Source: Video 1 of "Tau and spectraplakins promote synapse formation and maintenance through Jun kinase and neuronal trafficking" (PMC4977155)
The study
The authors use Drosophila neurons, in primary culture and in the animal, to ask what the microtubule-associated protein Tau and the spectraplakin Short Stop (Shot) do in neurons, with attention to microtubules, transport in axons and synapses.

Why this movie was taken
It is part of the basic description of Tau in normal neurons. Primary neurons were taken from embryos and filmed alive after 2 days in culture; no mutant or drug treatment is mentioned for this movie. They carry tau304, a protein trap line in which the endogenous tau gene is tagged with GFP (green), and Jupiter-Cherry, a tagged microtubule-binding protein (red). Overlap of the two colours looks yellow. Single merged panel, 508 by 360 pixels, 120 frames. Images were taken every 15 s on a spinning disk microscope. No clock or scale bar is visible in the frames checked, and the scale is not stated.

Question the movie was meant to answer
Where is endogenous Tau found in a living neuron, and how does its distribution compare with that of Jupiter?

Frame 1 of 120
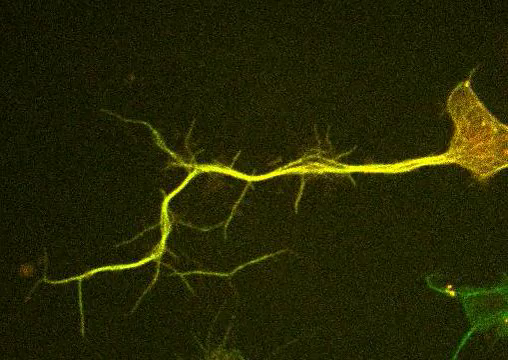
This neuron, two days in culture, has built a polarised axon whose core is a bundle of parallel microtubules, the support for its shape and the track along which kinesin and dynein carry cargo. Tau binds along the microtubule lattice, behind the growing plus ends (fly neurons, PMC8284659). In other work it has been linked to microtubule growth, bundling and motor traffic, while Jupiter is a separate microtubule binder that serves here as a reference for the polymer. Because the GFP sits in the endogenous tau gene, the movie asks where Tau normally resides and whether it follows Jupiter as the neuron remodels.

Tau and Jupiter already overlap along the whole axon, from its exit at the cell body through the main fork to the far end, as expected if both coat the same bundles; the thick shaft is too bright in the display to compare their amounts. The shaft loosens into separate strands midway, where fine side processes emerge, and the bundle of the upper fork branch is also splayed, before its bend. The balance shifts along the neuron: Jupiter dominates in the soma, the two are about equal or lean to Jupiter in the midway side processes, and Tau gains toward the axon's far end and most distal branches. A neighbouring cell shows Tau with little Jupiter, probably because it expresses less of the Cherry marker.

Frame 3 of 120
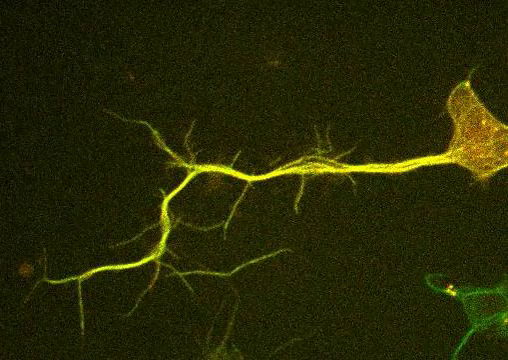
The neuron keeps its main axonal bundle in place while its thinnest processes adjust at their ends. Over these 30 s the compact shaft, the fork and the loosened stretch midway hold their shape, with Tau and Jupiter together along them. The bundle as a whole is therefore steady, but this does not tell us how long each microtubule lives; in fly axons the bundles are thought to be fairly loose and under active turnover (PMC9320987).

Two fine branches from the distal axon, one on each side of the bend, reach slightly further, by roughly a tenth of their length. These shifts are small, but they fit microtubule plus ends growing inside processes with few polymers, or actin pushing the tip; a change of focus could look similar. The long inner branch and the upper fork branch do not change measurably. Tau remains detectable almost to the ends of the branches, so it is not confined to the thick bundle.

In the Tau-labelled neighbour, a thin process straightens and then curls into a near-closed loop, probably a flexible microtubule bundle being bent by its surroundings or by motors.

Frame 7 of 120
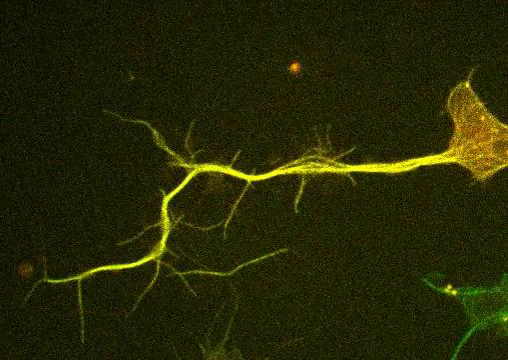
The neuron goes on remodelling its thin side branches one by one while the main bundle holds. Over this minute the branch hanging from the distal axon lengthens by about a tenth in small steps, yet inside it Tau and Jupiter together drop to about half their level along the outer part: the brighter stretch, which reached most of the way to the tip, now ends nearer the base. A step of this kind, equal in both markers, is what the shrinkage or withdrawal of one microtubule (or a small group) would leave behind, while others still support the tip. Branch length and microtubule content therefore seem to be set separately, and Tau falls with the polymer rather than spreading over what remains.

The branch on the outer side of the bend withdraws, undoing its earlier extension. Opposite behaviour in neighbouring branches argues against a shared drift or focus change and suggests local control at each tip, probably by microtubule dynamics together with actin-driven movement.

Tau and Jupiter stay together along the shaft, including the strands of the loosened stretch, so that splaying is a lasting arrangement on this timescale. In the neighbour, the curled process opens into a hook without breaking, which fits a flexible process being bent and released.

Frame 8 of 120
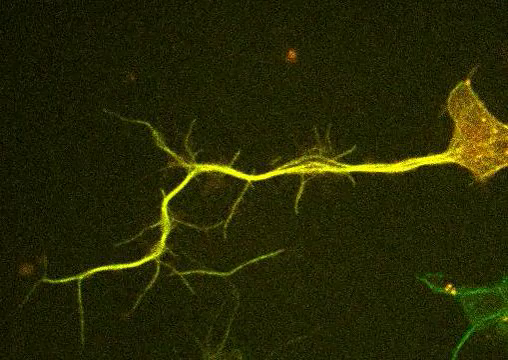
The neuron keeps its axonal microtubule core unchanged over these 15 s, while its longest side branch pulls back at the tip. The long inner branch at the bend, steady until now, loses close to a tenth of its length in this single interval, fast enough to suit a few microtubules switching to shrinkage or an actin-based pull on the tip. The hanging branch, by contrast, still gains slightly and the outer branch at the bend holds, so a shared focus change is unlikely to explain the loss.

The loosened stretch keeps the same strands and side processes, with Tau and Jupiter still together, so neither marker visibly redistributes along the core on this timescale.

In the neighbour, the Tau-labelled hook pushes its bend slightly farther out without breaking, probably continued flexing. The cell body's puncta look sharper, more likely through focus than new Tau or Jupiter accumulation.

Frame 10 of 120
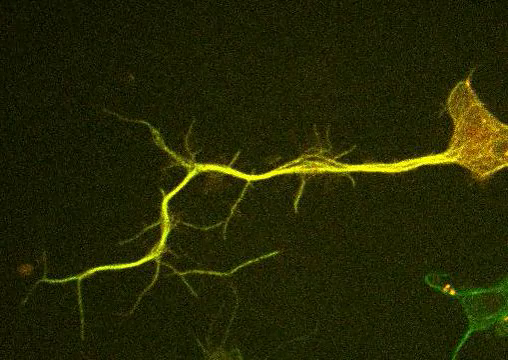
The neuron is now drawing back several of its thin distal branches while the axonal bundle stays put. The long inner branch at the bend shortens slightly for a second interval, the hanging branch gives back part of its recent gain, and the outer branch also loses a little. The longer lower branch at the bend instead curves outward at its end, and the shorter one beside it reaches marginally farther. This mixture still suits local control, probably microtubule shrinkage or actin-based pulling at each tip, though focus may contribute.

In the hanging branch the outer part keeps its lower level of both Tau and Jupiter, so the content lost over the previous minutes has not been restored.

Tau and Jupiter remain together along the shaft and its loosened strands, with no visible redistribution. In the neighbour, the Tau-labelled hook rounds into a closed-looking loop within about 15 s, so it bends reversibly. Bright puncta in the cell body become less distinct, through vesicle movement or focus.

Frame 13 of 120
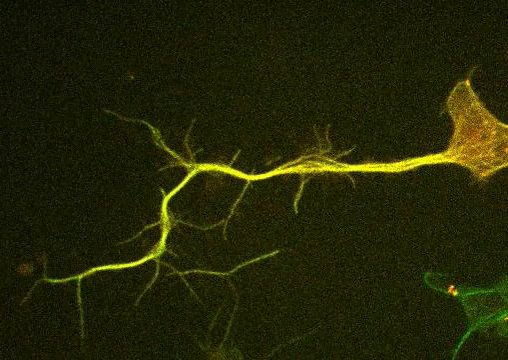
The neuron keeps turning over its finest branches while the axonal core stays put, and one branch now reverses direction within seconds. The long inner branch at the bend re-extends over about 30 s, then gives back most of that gain in the next 15 s, so this tip alternates between advance and withdrawal. Slower gain followed by quicker loss would suit microtubule growth and catastrophe, but actin-driven tip movement could do the same.

The longer lower branch loses its curved end and then shortens further, to about four fifths of its length at frame 10, whereas the shorter one beside it keeps extending. Beside the main fork, a short spur becomes clearer, probably a small process extending or moving into focus.

Tau and Jupiter remain together along the shaft and its loosened strands, so tip remodelling proceeds without visible redistribution of either marker in the bundle. In the neighbour, the Tau-labelled loop relaxes back toward an open hook.

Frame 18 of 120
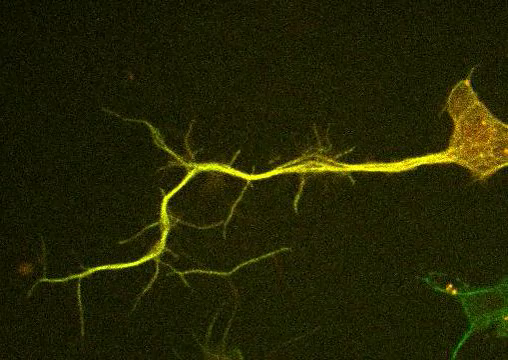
The neuron now lengthens its long inner branch while the short branch beside it gives way, so branch length still seems to be set tip by tip. The inner branch, which had been alternating, advances in small steps over about 45 s and then nearly stops, back at its original length, and keeps this gain through this frame. Tau and Jupiter both reach along the new stretch, so probably at least one microtubule has followed or driven the tip, with Tau binding the polymer soon after it forms or moves in.

The shorter lower branch holds for about 30 s and then loses roughly a third of its length, mostly within one 15 s interval, while the longer lower branch regains part of what it had lost. At the axon's end, the two fine terminal processes diverge: the downward one shortens while the upward one reaches farther. Catastrophe of a few microtubules or actin-based withdrawal could explain the losses; the faintest tips may also shift focus.

The shaft, fork and loosened strands remain unchanged, with both markers together. The neighbour's hook flattens and dims, continuing its flexing or leaving focus.

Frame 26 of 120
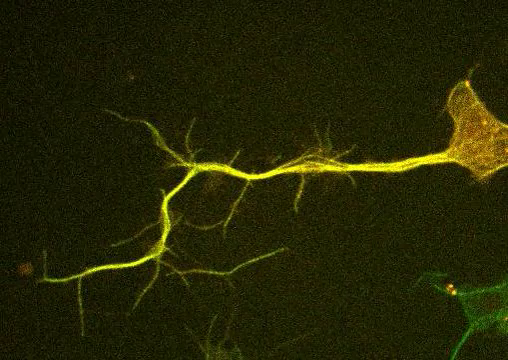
The axon's far end is now losing its finest extensions, while the bundle behind it stays intact. Of the two terminal processes, the downward one disappears within the first 45 s or so. The upward one, which had been reaching farther, ends up shorter, so both are now reduced without visible retreat of the shaft. Loss of the few microtubules in each process, or actin-based withdrawal, could explain this; the faintest tips may also leave focus.

At the bend, the outer branch does the opposite, holding its length at first and then reaching outward over the second minute, with faint Tau along the new stretch. The long inner branch keeps nearly all of its recent gain, so that extension has lasted about two minutes, perhaps because microtubules there have become more stable.

Tau and Jupiter remain matched along the shaft and loosened strands, so this tip turnover still leaves Tau's distribution in the core unchanged. The neighbour's Tau-labelled hook stays flattened and faint, without closing again.

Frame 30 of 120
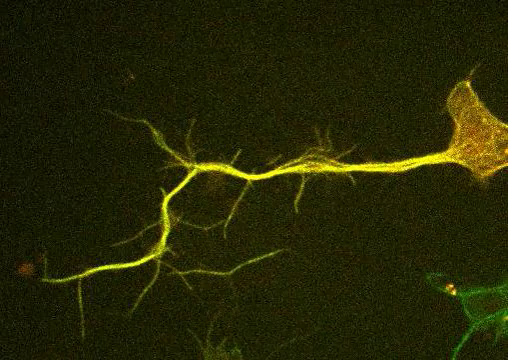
The axon keeps its microtubule core steady through this minute, while microtubule content shifts inside one of its thin branches. In the longer lower branch at the bend, the stretch that carries about twice as much of both Tau and Jupiter runs outward from roughly three fifths to more than four fifths of the branch, although the tip itself hardly moves. That would suit a second microtubule, or small group, growing or sliding alongside one that already reaches the end, and Tau appears on it as soon as Jupiter does. Single polymers are not resolved, so their number is a guess.

Next to the cell body, the shaft can be made out as parallel strands that carry both Tau and Jupiter and hold their spacing. Tau therefore seems to follow the sub-bundles throughout the core. The curved branch near the middle of the axon keeps its shape.

The hanging distal branch gains a little length over about 45 s and then gives some back. The long inner branch still keeps its extension. The last terminal process fades slightly, through shortening or focus.

In the neighbour, the Tau-labelled process curls from its flattened state into a nearly closed loop over the last 30 s, so its flexing had only paused.

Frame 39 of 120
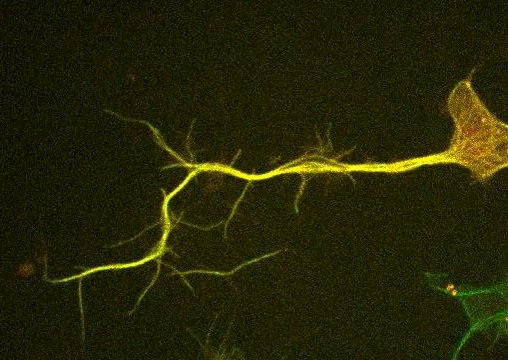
The neuron's main bundle holds its layout for another two minutes or so, but its far end and its longest branch both lose microtubule content. The long inner branch drops back abruptly just after frame 30 and within a minute is shorter by nearly a fifth; by this frame only a faint, thin end has re-advanced toward the old tip. Its earlier extension was therefore not secured.

At the axon's end, a short process briefly regrows where the downward one had been, then vanishes by this frame. With it, the last stretch of shaft loses roughly a third of its Tau and about a quarter of its Jupiter in one interval. Because both markers fall together, some microtubules have probably shrunk or slid back out of the terminal stretch.

In the longer lower branch, the brighter stretch that had run outward shrinks back, with the tip in place. The outer branch at the bend gains a little length, with faint Tau along it.

Where the axon leaves the cell body, strands carrying both markers briefly become clearer as they spread into the soma, which suggests that Tau also coats microtubules feeding the bundle; focus could explain this. The neighbour's Tau-labelled loop opens and flattens again.

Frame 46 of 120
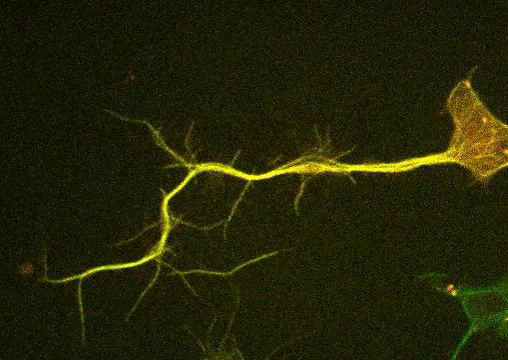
The neuron's long inner branch falls to its shortest so far, about a fifth below its length at the start, while the axonal bundle keeps its form. The tip alternates: it drops just after frame 39, recovers part of the loss within a minute, and drops again near frame 44. A faint thread sometimes remains visible beyond the bright end, so the outer membrane process or a sparse microtubule may outlast the main polymers.

In the hanging branch the opposite happens: the stretch with about twice the Tau and Jupiter lengthens from just over half to about two thirds of the branch without a matching gain at the tip, probably microtubules growing or sliding in. The longer lower branch gains a little length while the outer branch gives back its recent gain, again favouring tip-by-tip control.

A second cell at the lower edge keeps a fine process that ends close to the kink of the inner branch, as it has since the first frames; it had become fainter and now brightens again. Contact cannot be judged.

In the cell body, curved strands carrying both markers become clearer and converge on the axon base; focus may account for this. The Tau-labelled neighbour's flattened process thins and reaches outward, without curling again.

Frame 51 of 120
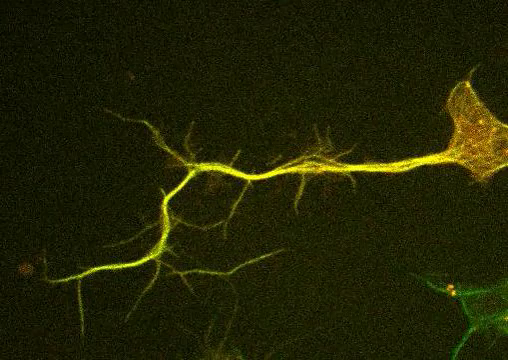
The neuron's axonal core stays in place while small processes keep adjusting, and its long inner branch begins to recover, regaining roughly a tenth of its length after its low point. The outer branch at the bend also ends farther out, and a short spur beneath the loosened stretch gains a little curved length in the last 30 s, probably through microtubule entry or actin-driven tip movement.

In the hanging branch the brighter stretch of Tau and Jupiter now reaches close to the tip, while the tip itself falls back slightly. Content and length again move separately, which suits microtubules extending inside a process whose end is controlled by something else, perhaps actin.

Beside the cell body, parallel strands in the shaft still carry both Tau and Jupiter, so Tau's association with the sub-bundles lasts for many minutes. The second cell's faint processes flicker near the detection limit without a clear loss; the one ending near the inner branch remains visible.

In the Tau-labelled neighbour, the flattened process opens into a narrow fork-like shape, then straightens and points outward within about 30 s, more consistent with flexing than with new growth.

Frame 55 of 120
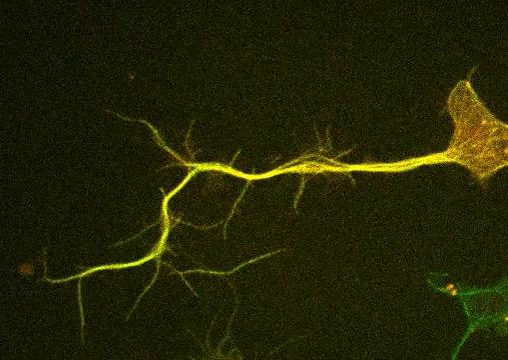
The axon's bundled core stays unchanged over this minute, with Tau and Jupiter still together along its parallel strands, while a few tips continue small, independent changes. The outer branch at the bend gives back its latest gain in small steps, whereas the shorter lower branch reaches farther by about a fifth, mostly within the last 30 s. The long inner branch holds the length it has regained but remains shorter than it was before its retreat, so the recovery is only partial and its end still looks labile.

The Tau-labelled neighbour's process reaches farthest outward about halfway through, then its end pulls back and folds into a blunt hook within the last 15 s. Such quick folding fits bending of a flexible process better than disassembly of its microtubules, although its end also appears to withdraw.

The second cell's process toward the inner branch brightens near its base, perhaps as more microtubules enter it; its sideways process stays faintly visible.

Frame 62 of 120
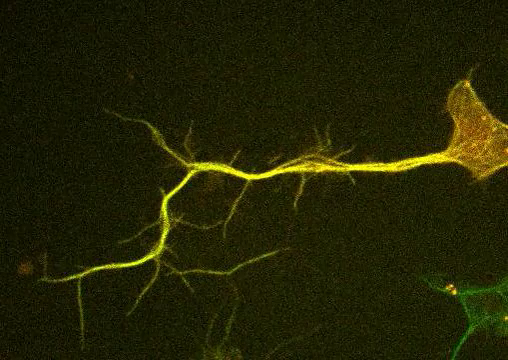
A process of the second cell, at the lower edge of the field, buckles beneath the neuron's long inner branch. It ends close to the kink of that branch, and between frames 58 and 60 its lower half folds into a zigzag while both ends stay roughly in place; by about 30 s later it is smooth again. Tau follows the folds, so it stays on the bent microtubules. A flexible shaft compressed between two held ends would behave this way, through growth or sliding of its microtubules or movement of an end. That hints at some attachment near the kink, but contact is not shown.

On the neuron, the hanging branch adds roughly a tenth of its length, most of it within the last 45 s. The axon's far end reaches slightly beyond the base of the upward process in the last 30 s, with both markers detectable there, so a few microtubules may have advanced. The outer branch and the shorter lower branch both shorten. The main bundle and its Tau stay unchanged.

In the Tau-labelled neighbour, the blunt hook opens and points outward again, so that fold was reversible.

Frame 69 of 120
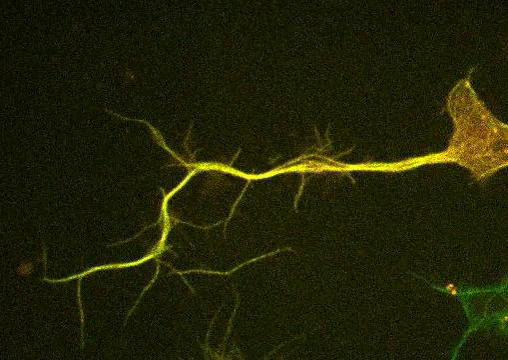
The neuron's long inner branch extends again, gaining about a tenth of its length over the last minute and returning to where it stood at the start. Both markers reach into the new end, as expected if Tau binds polymer that grows or slides in. The outer branch reverses its earlier shortening and advances in small steps, and the longer lower branch reaches farther, mostly in the last 45 s. Three tips advancing together could share a cause, yet the hanging branch merely holds, so local control remains the simpler reading.

The axon's far end loses the small extension seen at frame 62 within the first 15 s, while the upward process beside it becomes clearer and slightly longer. Frame 62 was therefore a brief probe rather than renewed outgrowth. The few microtubules at this end may have withdrawn from the forward tip and bent or grown into the upward process, although focus may add to the clarity of so thin a structure.

The shaft and its loosened strands stay fixed. In the Tau-labelled neighbour, the flattened process narrows and points farther outward by the end, through straightening, growth or both.

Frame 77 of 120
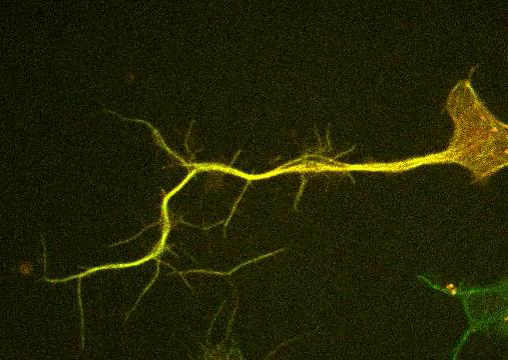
The neuron keeps its axonal core fixed for another two minutes, while its far end tries again to grow. The upward terminal process lengthens by about a third, and a short forward probe reappears beside it for some frames around frame 75 and is gone again by this frame. Only the upward process keeps its gain, so the few microtubules of the terminal stretch may favour that route.

The long inner branch holds its length for most of the interval, then loses roughly a tenth at its faint end within the last 30 s. Its shaft stays intact with Tau still on it. In the hanging branch, the stretch with about twice the Tau and Jupiter retreats to less than half of the branch while the tip stays out, so again content and length come apart. The outer branch reaches its farthest point so far at frame 76 and then starts to shorten.

In the cell body, a fine meshwork of strands carrying both markers continues into the parallel strands of the axon base, again placing Tau on somatic microtubules.

In the Tau-labelled neighbour, the process shortens within 15 s, reaches out again over about a minute, then ends slightly shorter and blunter, probably by renewed bending.

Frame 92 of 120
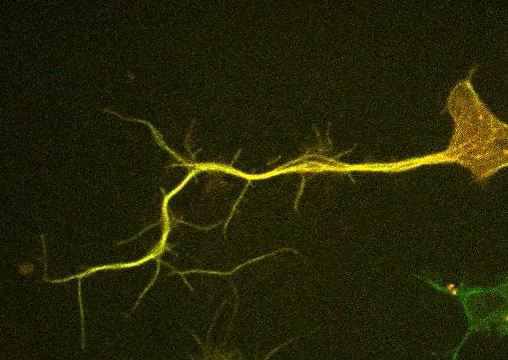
The neuron restores the tip of its long inner branch while its axonal core keeps the same layout for almost four more minutes. The tip advances over about the first two minutes, curves over at its end, and then holds that gain, so the loss at frame 77 was a brief pullback. Faint Tau follows the regained stretch, as expected if a few microtubules regrow or slide in. The curve suggests that they are thin enough to be bent.

Nearby, the outer branch holds for about 30 s and then loses roughly a sixth of its length within a single 15 s interval, staying short afterwards; so sudden a loss suits catastrophe or a quick retraction. In the longer lower branch, the stretch with about twice the Tau and Jupiter surges outward near frame 82 and shrinks back over the following two to three minutes, while the tip loses only a little length. The upward process at the axon's end dims for about a minute, then comes back longer.

The second cell's sideways process becomes clearly brighter in both markers, through added microtubules or focus. In the Tau-labelled neighbour, the process reaches outward again but becomes fainter, without curling.

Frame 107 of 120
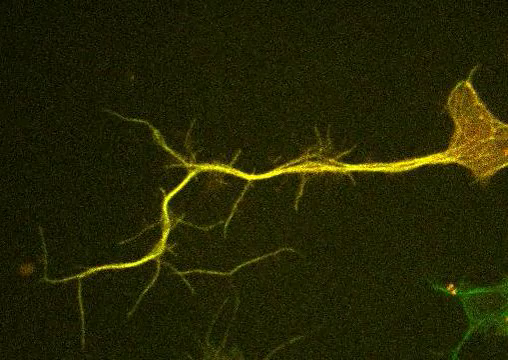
The neuron keeps its axonal core in place for almost four more minutes, and its long inner branch now holds the length it regained by frame 92. Apart from small fluctuations at the curved tip, that recovery lasts, perhaps because microtubules there are for now stabilised. The upward process at the axon's end reaches slightly farther and ends in a small bulge, which suggests a tip that is still growing. The outer branch makes a brief advance and loses it again, while the longer lower branch keeps its length.

In the upper fork branch, the splayed stretch before the bend is the same as at the start, so it is a lasting arrangement of separated microtubules. Beyond the bend, the brighter part of the bundle has crept outward while the tip stays put, with Tau and Jupiter rising together, as expected if further microtubules extend into the branch.

Curved somatic strands carrying both markers become clearer and run toward the axon base, again through remodelling or focus.

In the Tau-labelled neighbour, the process reaches farthest within about the first minute, then withdraws unevenly and ends shorter.

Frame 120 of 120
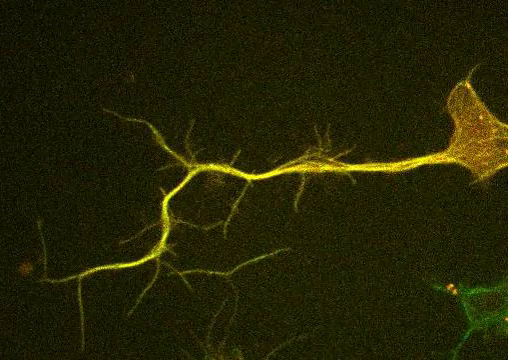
The neuron ends the recording with its microtubule core still in place after about 30 minutes, and Tau and Jupiter still together along the shaft and loosened strands. Endogenous Tau therefore lies mainly along axonal bundles, extends into thin branches and is more diffuse in the soma. Overlap alone cannot show how fast individual Tau molecules exchange.

The upward process at the axon's far end reaches its greatest length, about twice that of the first frame, although the terminal shaft beneath it is dimmer in both markers than at the start. A small net outgrowth has thus taken place where the axon as a whole has not advanced, probably with few microtubules.

The long inner branch keeps its curved end for about two minutes, then loses it within 15 s and finishes slightly shorter. The second cell's fine process still ends at or near the kink of this branch in the image, where it has been throughout; touching or adhesion cannot be confirmed. The splayed stretch of the upper fork branch persists unchanged.

Somatic strands blur again, probably through focus. In the Tau-labelled neighbour, the process briefly curls, then flattens and ends short.

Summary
This neuron combines a durable axonal bundle with fast turnover at its thinnest ends. The shaft, main fork, loosened midway strands and the splayed stretch of the upper fork branch keep their layout from 0 to about 30 min, with Tau and Jupiter together; that shows a steady arrangement, not long-lived single microtubules. Fine branches change individually. The long inner branch alternates before about 3 min, recovers by 4 min, withdraws abruptly near 7.5 min, is shortest at about 10 to 11 min, is back by 17 min, loses its tip near 19 min, regains it by 21 min and drops its curved end near 29 min. The downward terminal process is gone by 5 min and briefly regrows near 8 to 9 min; when this stub vanishes, the last stretch of shaft loses about a third of its Tau and a quarter of its Jupiter. The upward process doubles its length by the end, and the hanging branch gains about a quarter. Inside the hanging and longer lower branches, both markers drop about twofold at a point that moves back and forth while the tip stays, probably the end of one or a few microtubules. The Tau-labelled neighbour repeatedly curls and opens one process.

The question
Partly answered. In this living neuron, Tau lies mainly along axonal microtubule bundles, including their separate strands, and reaches into thin branches; it is more diffuse in the cell body. It overlaps Jupiter along the shaft from frame 1 to frame 120, although the thick shaft is close to the display ceiling, so amounts cannot be compared there. In unsaturated branches the two rise and fall together. Early in the movie the displayed Jupiter-to-Tau ratio falls from about 1.4 in the soma, through about 1.0 to 1.2 in the midway side processes, to about 0.9 in the distal shaft and 0.8 at the axon's end. The distal lean toward Tau is gone by the end, as Tau-GFP fades more than Jupiter, probably by bleaching. Frames 30 and 51 show both on parallel strands; frames 46, 77 and 107 show them on somatic strands. The Tau-labelled neighbour with little Jupiter suggests that overlap is not simply GFP bleed-through. One main neuron in a merged view cannot show exchange or individual microtubules.

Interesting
First, Tau relative to Jupiter rises toward the axon's far end. In rodent neurons, microtubule domains in the distal axon are mostly labile and rich in tau (PMC11491807); a similar preference could act here, or free Jupiter may raise the soma signal. Confidence is moderate. Separate-channel ratios with tags swapped, plus FRAP, would test this.

Second, the twofold steps in Tau and Jupiter inside thin branches move independently of the tip (hanging branch at frames 7, 51 and 77; longer lower branch at frames 30 and 82). I am confident of the steps, less so that each is one microtubule. Imaging EB1 and actin together, or electron microscopy after filming, would show this, and tau or shot mutants could reveal what sets the number.

Third, the second cell's process ends at or near the inner branch's kink throughout, dims between about frames 21 and 40, and buckles at frames 59 to 60 as if held at both ends. Attachment is possible; confidence is low. Membrane labels, z-stacks and adhesion markers would help.

